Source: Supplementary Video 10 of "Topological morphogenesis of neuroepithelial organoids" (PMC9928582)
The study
The authors grow free-floating neuroepithelial organoids from mouse embryonic stem cells (E14 line), image them in 3D with or without retinoic acid (RA), and measure the shape and topology of their tissue surfaces.

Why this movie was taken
It shows one organoid given 250 nM RA on day 2 of differentiation and followed to day 4. The organoid was labelled with SiR-actin and imaged by light sheet (z stack every 30 min, 3 µm steps, 200 µm depth). The frames are not raw fluorescence: they are computed triangular meshes of the segmented apical surfaces, which enclose fluid-filled lumens; each closed surface defines one epithelial lobule. The outer organoid boundary is not drawn. Colour is local Gaussian curvature K, from -0.015 (purple, saddle-like) through 0 (white, flat or cylinder-like) to +0.015 µm^-2 (green, dome-like). Single panel; printed clock runs from 3.5 to 49.5 h (the paper counts hours after RA treatment). No length scale bar.

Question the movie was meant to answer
How do the number, shape, connectivity and local Gaussian curvature of the apical surfaces behave over time in an RA-treated organoid?

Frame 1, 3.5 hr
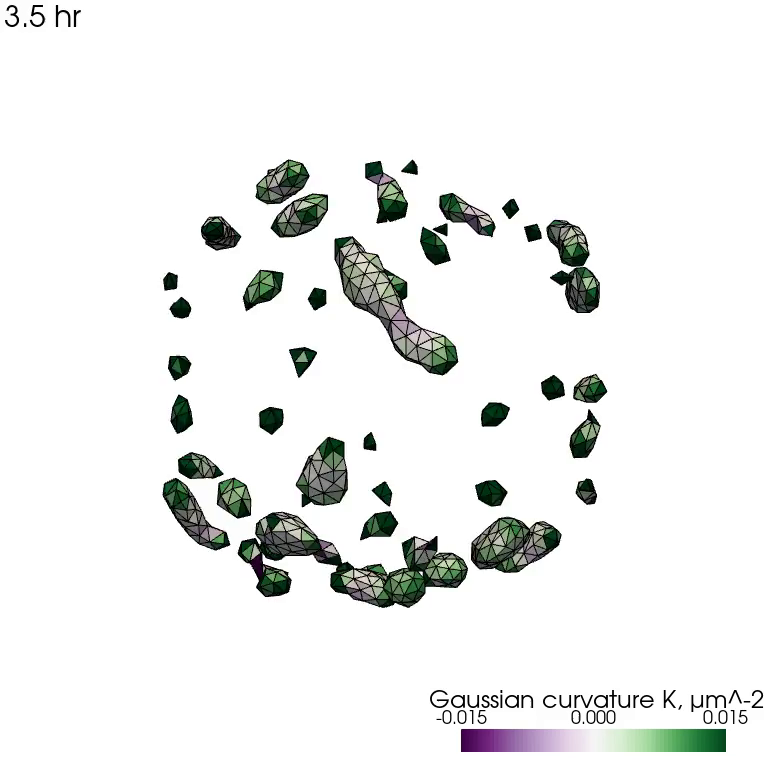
The organoid is a ball of mouse neuroepithelium made of several lobules, each an epithelium wrapped around its own fluid-filled lumen. In such epithelia, cells point their actin-rich apical faces inward, seal them with junctions and move ions and water into the cavity. Apical constriction, fluid pressure and crowding by dividing cells then shape the surface. Two lumens can become one only if the tissue between them remodels and their apical faces join. Retinoic acid, a neural patterning signal, was added 3.5 h ago, and the movie asks how the lumens' number, shape and connections then change.

At this point the tissue is highly fragmented: several dozen apical surfaces lie apart, many near the organoid's periphery and fewer inside. Most are small and dome-like all over, as expected of closed pockets; the darkest imply radii of roughly 8 µm or less, though meshes of a few triangles give only coarse curvature. Larger lumens are elongated with flatter flanks, and the longest, in the interior, has a saddle-like waist between two swellings. That neck could be a recent fusion, a constriction or simply uneven growth; one frame cannot tell. No through-holes are evident, so the lobules appear mostly separate and topologically simple. Whether RA has acted yet cannot be judged.

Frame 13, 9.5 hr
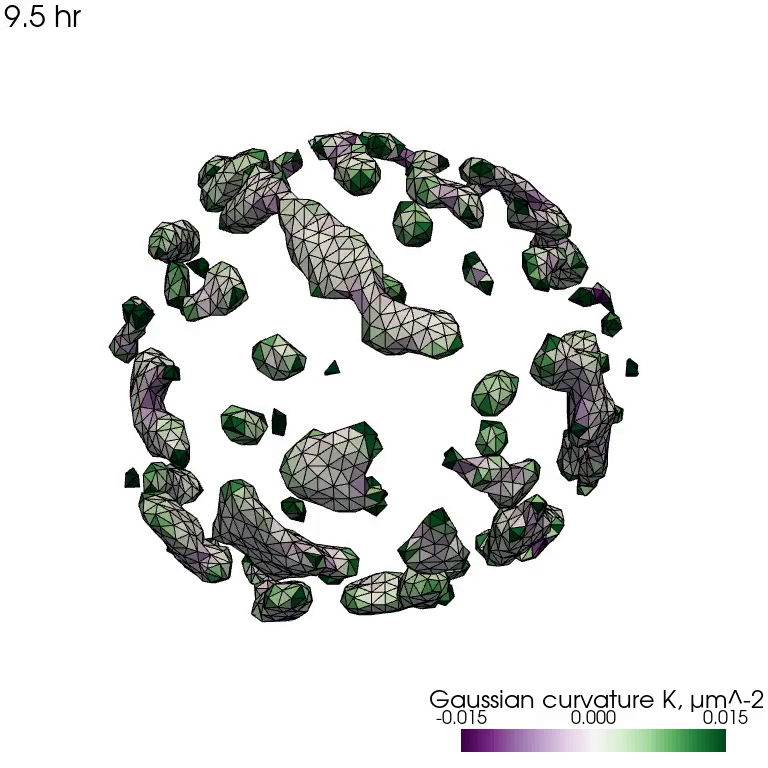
The lobules are enlarging their lumens and some neighbours may be joining, though growth is better supported than fusion. Much of the apparent swelling is a step in how the surfaces were segmented: total projected lumen area nearly doubles at 4.5 h, halves at 5.5 h, and jumps by half again between 8.0 and 8.5 h, too fast and too uniform for secretion or division. Real growth lies underneath. From 4.0 to 8.0 h, between those steps, the long interior lumen gains about 30% in projected area and the broad lumen below it about 75%, and a companion rendering of the same organoid enlarges without the jumps. Surfaces look paler because curvature falls as radius grows. Fluid secretion and added apical area from proliferating cells probably both contribute.

The long lumen's saddle-like waist has persisted for six hours, which argues against pinching off. At the periphery, separate domes give way to elongated, bent surfaces with saddle patches, as expected if neighbouring lumens join through necks, but these come and go with the segmentation steps. No through-hole is certain. An untreated organoid filmed the same way already has branched, joined surfaces at this time, so early joining does not require added RA.

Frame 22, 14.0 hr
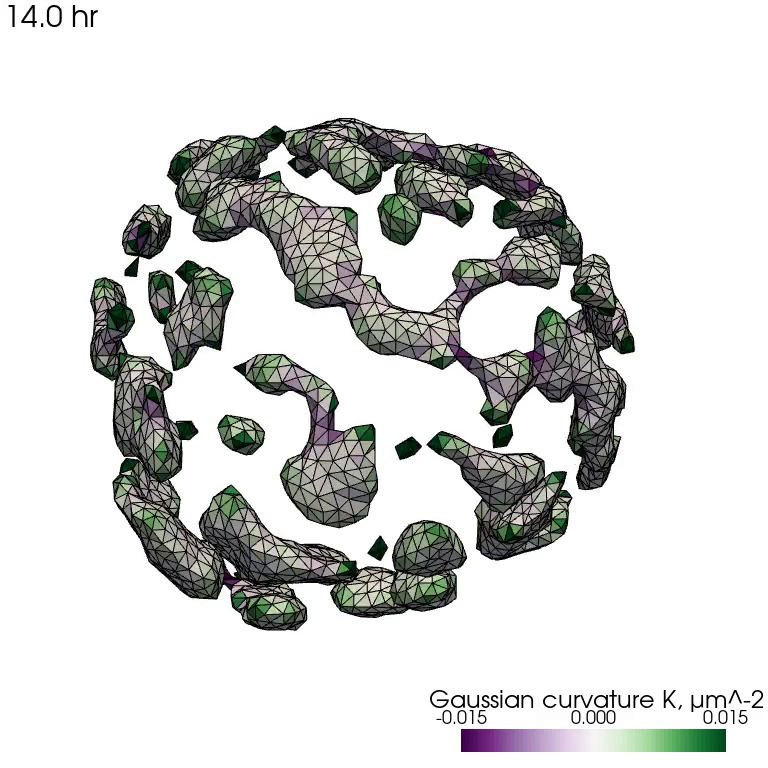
The lobules are now joining into a branched network, so fusion, which I earlier ranked below growth, has better support. By about 11 h the long interior lumen runs smoothly into its neighbour at the upper periphery. By 12.5 h its other end is linked through a small pocket to a peripheral lumen, and by 13.5 h a second arm reaches another. Both links persist to 14.0 h. The junctions are narrow, saddle-like necks: joining two closed surfaces removes one component and requires added negative curvature.

The small pocket beside the broad lumen shows a likely sequence, extending a tip toward it from 12.5 h and joining by 14.0 h. Cells between the lumens probably rearrange until apical faces meet and junctions reseal around a shared passage. That newest bridge needs to persist, since another thin link appeared at 11.5 h and was gone by 12.5 h. The arms nearly encircle tissue, but a closed loop is not certain.

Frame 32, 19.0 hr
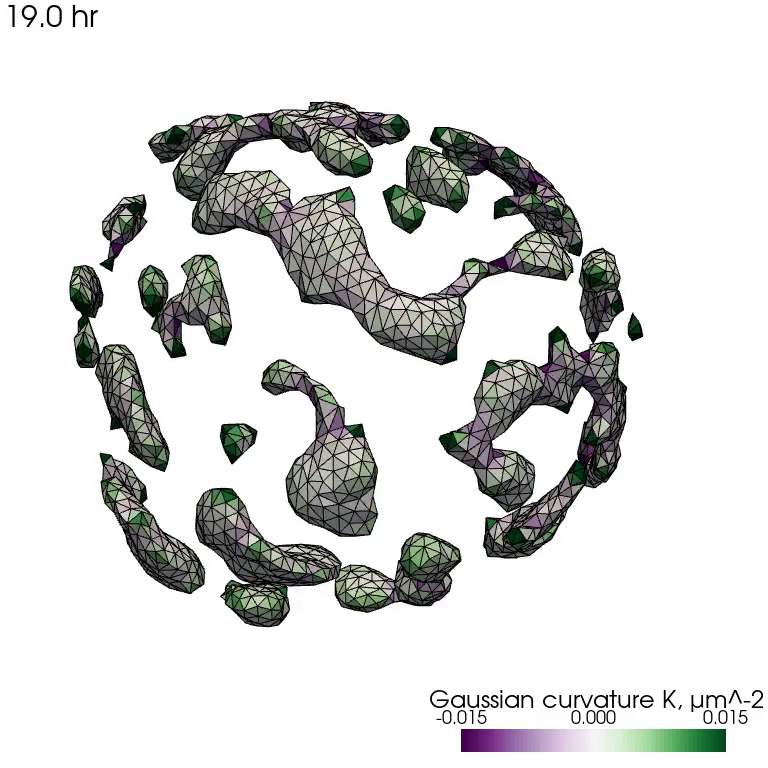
The lobules are probably consolidating their passages, although their surfaces appear to break apart. Nearly all lumens thin at 15.5 h, recover fully at 16.0 h and thin again from 16.5 h, losing and regaining over a quarter of their projected area in single 30-min steps. A companion rendering of the same organoid grows smoothly throughout, so segmentation, not tissue-wide shrinkage, explains these swings.

The gaps that open with them deserve the same caution. The trunk's lower arm is missing at 15.0 and 15.5 h, is back at 16.0 h, and is missing again once the surfaces thin; the companion rendering shows it joined from 16.0 to 19.0 h. The bridge between the small pocket and broad lumen is lost from 16.5 to 18.0 h, reappears as a thread at 18.5 h and is joined at 19.0 h, while the companion shows it intact. The upper peripheral link is also interrupted, at 17.0 and 18.5 h. These necks are probably real but close to the detection limit, as expected for young, narrow passages.

The trunk itself thickens by about 14% from 14.0 to 19.0 h in the steadier rendering, so fluid inflow or added apical area still enlarges it. Two lobules at the upper periphery form an arch, seen at 15.0 h and again by 17.5 h. Beside the lower arm, lobules form a partial ring by 19.0 h, with no closed hole certain.

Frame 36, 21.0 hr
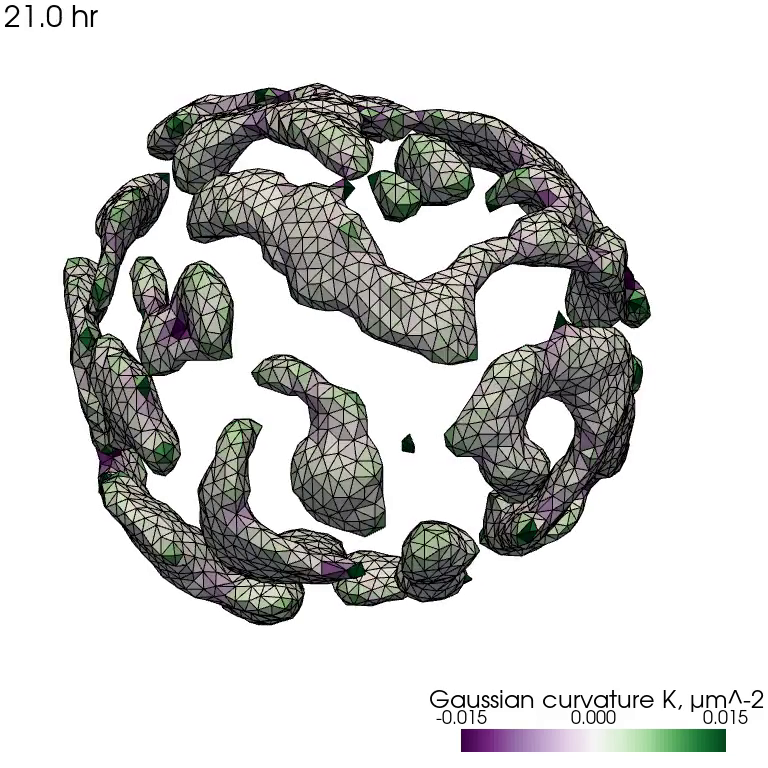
Neighbouring lobules are probably continuing to open and widen shared lumens, but most of the extra connectivity appears in a single step. Between 19.5 and 20.0 h the drawn lumens gain more than a third in projected area and many peripheral lobules join into bands, while a companion rendering of the same organoid gains only about 5%. Segmentation therefore produced the jump, reversing the loss at 16.5 h; it is not a burst of secretion or fusion.

The bridge from the small pocket to the broad lumen is firmer evidence: it is wider at 19.5 h, before that step, and stays wide, as expected when an open passage relaxes its tight saddle. The trunk's upper peripheral link, broken at 19.5 h, returns stout. Its lower arm and a link to the upper arch are drawn at 20.0 and 20.5 h; the companion shows both before the step, so they are not new fusions. By 21.0 h the arm is gone and the arch link nearly so. The companion also lacks the arm here, so this loss is probably a real brief parting rather than a detection gap.

The partial ring now frames a clear opening, although overlapping ends could mimic closure.

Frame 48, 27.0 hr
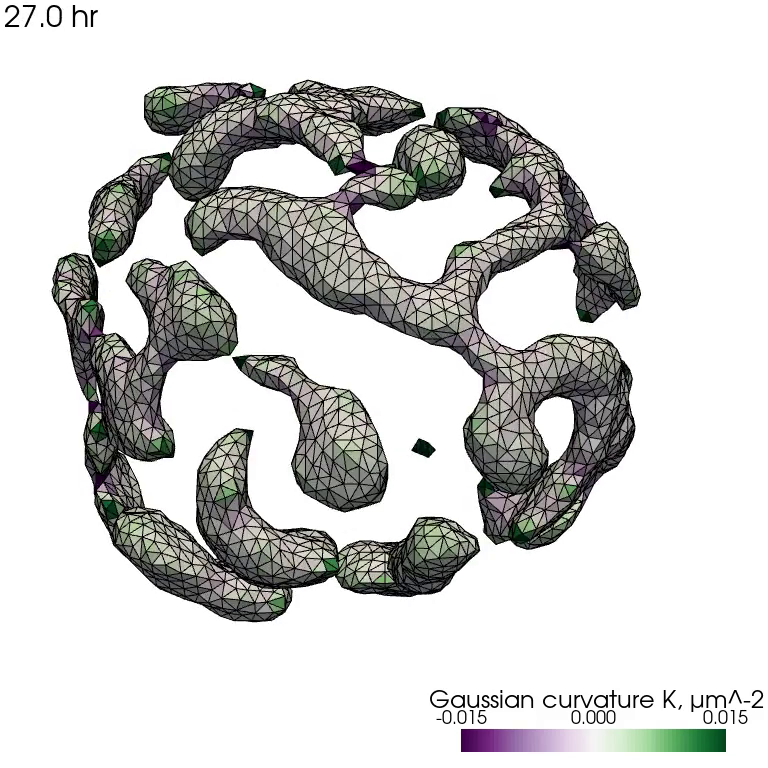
The long lumen is consolidating into the trunk of a branched network, showing how a fusion matures. Its lower end meets the ring-like lobule through a tight, strongly saddle-like neck at 22.0 h, which thickens and flattens by 24.0-25.0 h and is still stout at 27.0 h. This is the same arm that parted at 21.0 h, so that loss lasted about an hour. An opened passage would let fluid pressure equalise while cells rearrange and apical tension smooths the neck. In other epithelia lumen fusion can be driven mainly by pressure, or, in epiblast cultures with negligible pressure, by cell motion (PMC12238380); this movie measures neither.

The two-pronged lobule near the opposite end follows a similar course: its tight internal saddles at 23.0-24.0 h give way to a broad bridge into a peripheral lumen by 26.0-27.0 h. Other contacts stay unstable. The trunk's link to this lobule is seen from 22.5 to 26.5 h but is gone at 27.0 h, the broad lumen's tip touches the same lobule at 23.0 h and then withdraws, and the upper arch link drops out at 24.0 h, then returns; reseparation or segmentation could explain each.

Total lumen area has stopped rising since about 22 h. The ring's opening persists, but its overlapping lower ends still leave closure unproven.

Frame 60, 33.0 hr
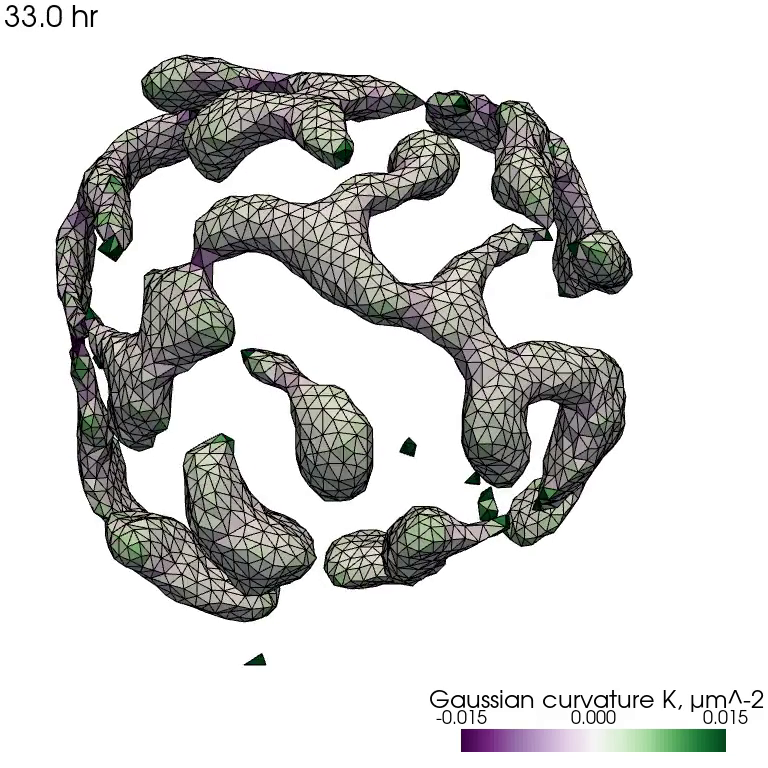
The lobules are trading partners as well as fusing. The trunk rejoins the two-pronged lobule by 27.5 h and stays joined to 33.0 h, so the loss at 27.0 h was momentary. That neck remains narrow and saddle-like, so it has lasted without relaxing as the trunk's lower junction did; local tension or a small passage could hold it tight. The same lobule makes trial contacts that do not last: the broad lumen's tip reaches it at 27.5-28.0 h and a thread reaches the curved lumen below at 28.0-28.5 h and 30.0 h, then each parts.

The round pocket changes owner. At 28.5-29.5 h it is joined securely to the upper arch and only by a pinched saddle to the trunk. By 31.0 h the balance has reversed, by 32.0 h the arch has parted and ends in a dome, and by 33.0 h a stout, smooth arm joins pocket to trunk. Cell rearrangement probably seals one passage while opening another.

The upper peripheral arm thins by 32.0 h and is only a thread at 33.0 h; collapse or weak actin detection both fit. The lower peripheral lumen gains a bridge to the ring-like lobule's outer limb from 30.0 h. The ring's lower ends come close at 31.0 h, then fragments separate them, favouring a hook over a stable closed loop.

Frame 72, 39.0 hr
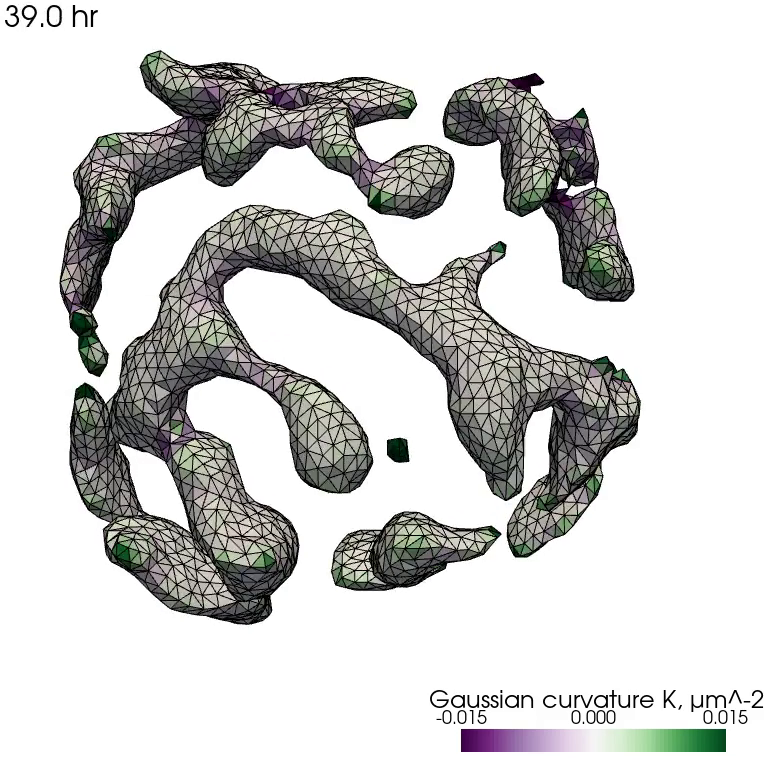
The interior lobules are merging into one large branched lumen. The trunk's tight neck to the two-pronged lobule broadens by 36.0 h and is now a smooth, nearly flat-walled arch, so that slow neck was delayed rather than held permanently tight. The broad lumen's tip joins the same lobule at 33.5 h and the curved lumen below follows at 35.5 h. Both had touched it briefly hours earlier, but these joins persist, though the newer neck remains saddle-like. This sequence fits trial contacts, then an open passage that widens as cells rearrange. The core's branches mostly end blindly, giving a tree without a clear closed loop.

The round pocket changes partners again: its arm to the trunk is gone at 35.5 h, just as the upper arch reaches it. Trunk contact returns at 37.0-38.0 h, making a three-way junction, before only the arch link remains. The trunk's upper arm parts at 33.5 h, stretches out to touch the peripheral lobule again at 35.5 h, then snaps at 36.0 h and leaves a piece on that lobule. A thin, blind arm remains to 39.0 h, so it breaks as well as shortens.

That peripheral lobule's two limbs meet at 38.0-39.0 h through strongly saddle-like junctions with small gaps between them, possible transient windows or patchy segmentation.

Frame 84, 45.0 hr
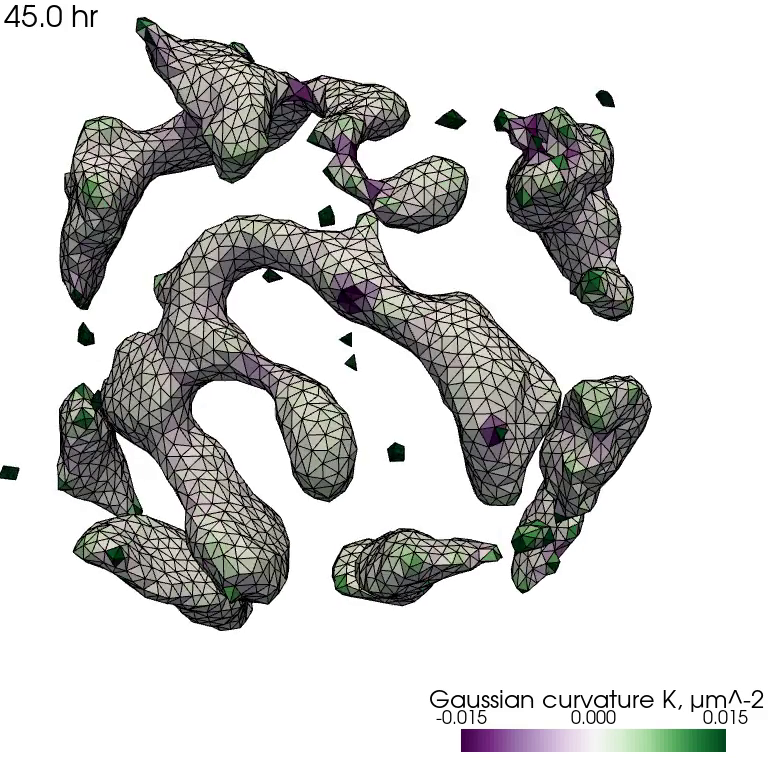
The large branched lumen is smoothing its core while losing a side branch, so fusion here is still reversible. The curved lumen's newest neck loses its tight saddle by 41.0 h and becomes a nearly flat-walled limb, repeating the open-then-widen sequence. The blind upper arm breaks off at 39.5 h, stranding a fragment that lasts about an hour, and its base sinks to a bump on the trunk wall, as expected if a thin branch pinches off and apical tension draws in the stump.

The trunk's junction with the ring-like lobule turns saddle-like at 40.0 h and shrinks to a bare contact at 40.5 h; a bridge returns at 43.0 h but none is clear at 44.0-45.0 h. I was wrong to treat that stout link as a lasting fusion. As it detaches, the lobule rejoins the lower peripheral lumen from 41.0 to 44.5 h, then parts again.

The two limbs of the upper peripheral lobule merge around small, strongly saddle-rimmed gaps that come and go, which self-fusion or patchy segmentation could produce.

The round pocket's arch link thins, breaks at 44.0 h and returns beaded, while a new trunk tip reaches toward the pocket; overlap could mimic contact. Dark saddle spots on the trunk at 44.5-45.0 h could be pits or tiny tunnels, but they appear alongside many specks, so segmentation error is likelier.

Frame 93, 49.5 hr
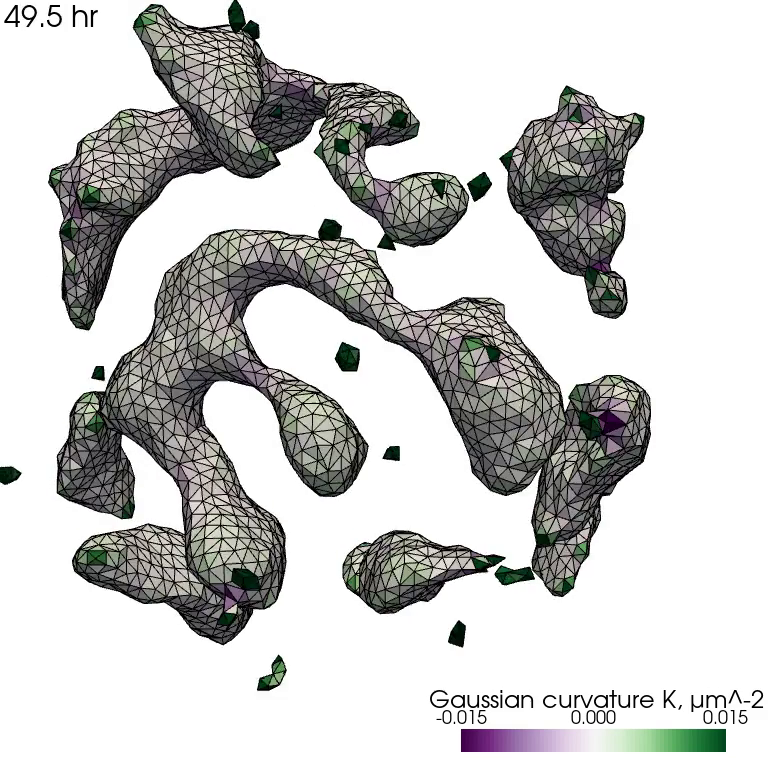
The core lumen holds its tree form while contacts at its edges open and close, so this network is still remodelling at the end. The trunk's new tip meets the round pocket at 45.5 h, making a tight three-way saddle with the arch's limb, separates at 46.0 h and meets it again at 46.5 h. By 47.0 h the trunk has let go, its tip retracts, and the pocket connects only to the arch, whose beaded neck thickens into a smooth limb. Cells probably reseal one passage while the other widens.

The ring-like lobule rejoins the trunk broadly by 46.5 h, then its neck tightens and seems to have parted by 49.5 h, although overlap makes this uncertain. Its bridge to the lower lumen at 48.5 h thins to a thread at 49.0 h and leaves only fragments.

The trunk narrows into a mildly saddle-like waist above its lower swelling, so the core is not simply smoothing; tension, lost fluid or stretching by surrounding tissue could explain this. Overall, several dozen surfaces have become about seven large, mostly flat-walled ones plus specks. An untreated organoid at the same time instead shows one broad apical sheet pierced by saddle-rimmed windows and a few smaller surfaces. That contrast fits a change in how lumens connect under RA, but it rests on one organoid each.

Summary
Neuroepithelial cells enclose fluid-filled lumens with their apical faces, so lobules can merge only where tissue remodels and these faces join. At 3.5 h the organoid shows several dozen separate, mostly small dome-like lumens. Lumens enlarge by 9.5 h, and from 11-14 h neighbours meet through narrow saddle-like necks. Some necks then widen and flatten: the trunk's lower junction from 22 to 25 h, its junction with the two-pronged lobule from 27.5 to 39 h. The broad and curved lumens touch that lobule briefly at 23-30 h, then join it lastingly at 33.5 and 35.5 h, forming one branched surface. Fusion stays reversible: the upper arm parts at 33.5 h, snaps again at 36.0 h and pinches off by 39.5 h, the ring-like lobule repeatedly detaches after 40 h, and the round pocket changes partners. By 49.5 h about seven large, mostly flat-walled surfaces remain, plus specks. Fluid pressure, apical tension and cell rearrangement are all plausible drivers; other epithelia fuse lumens by pressure or by cell motion (PMC12238380), and neither was measured here.

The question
Surfaces fall from several dozen at 3.5 h to about seven large ones at 49.5 h, while compact pockets become elongated and branched. Connections form and break, with net fusion. Strongly dome-like area falls from roughly a quarter of the drawn surface to about 3%, partly because lumens are larger; strongly saddle-like area stays at a few percent, marking junctions and relaxing in those that widen. No stable loop is certain: the apparent ring at 20-27 h has separated ends by 33 h, and the final core looks tree-like. Small saddle-rimmed gaps in one peripheral lobule at 38-43 h are possible transient windows. Abrupt changes at 4.5, 5.5, 8.5, 15.5, 16.0, 16.5 and 20.0 h are segmentation steps, because a companion rendering of the same organoid grows smoothly through them. That rendering prints times 4 h later, so intervals are safer than absolute hours. An untreated organoid starts with similarly scattered, partly branched lumens but ends mainly as one broad sheet with many saddle-rimmed windows, so RA may favour a few separate, tree-like lumens. One organoid of each cannot establish this.

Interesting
First, the round pocket passes from arch to trunk by 32 h, back to the arch by 35.5 h, and twice more forms a three-way junction (37-38 h and 45.5-46.5 h) that resolves in the arch's favour. Opening one passage may favour closing another. Confidence is moderate, because thin links may be missed. Dye injected into one lumen, with membrane imaging, would test true continuity.

Second, the broad lumen keeps a bulb and narrower neck after joining at 33.5 h, although nearby necks flatten. If the passage is open, pressure should equalise, so local tension or surrounding tissue may hold the shape. The shape is clear but the cause is a guess; laser ablation of neck actin or local myosin inhibition would test it.

Third, lumen growth stalls while the organoid keeps growing. From 20 to 49.5 h projected lumen area rises only about 5%, whereas the companion rendering's outer boundary expands by nearly half in projected area, and the trunk's midsection thins by roughly 30% after 21 h. Steady inflation alone does not explain this; tissue growth may be stretching the lumens. Overlap hides some surface, so true lumen volumes, with secretion blocked or proliferation slowed, would test it.

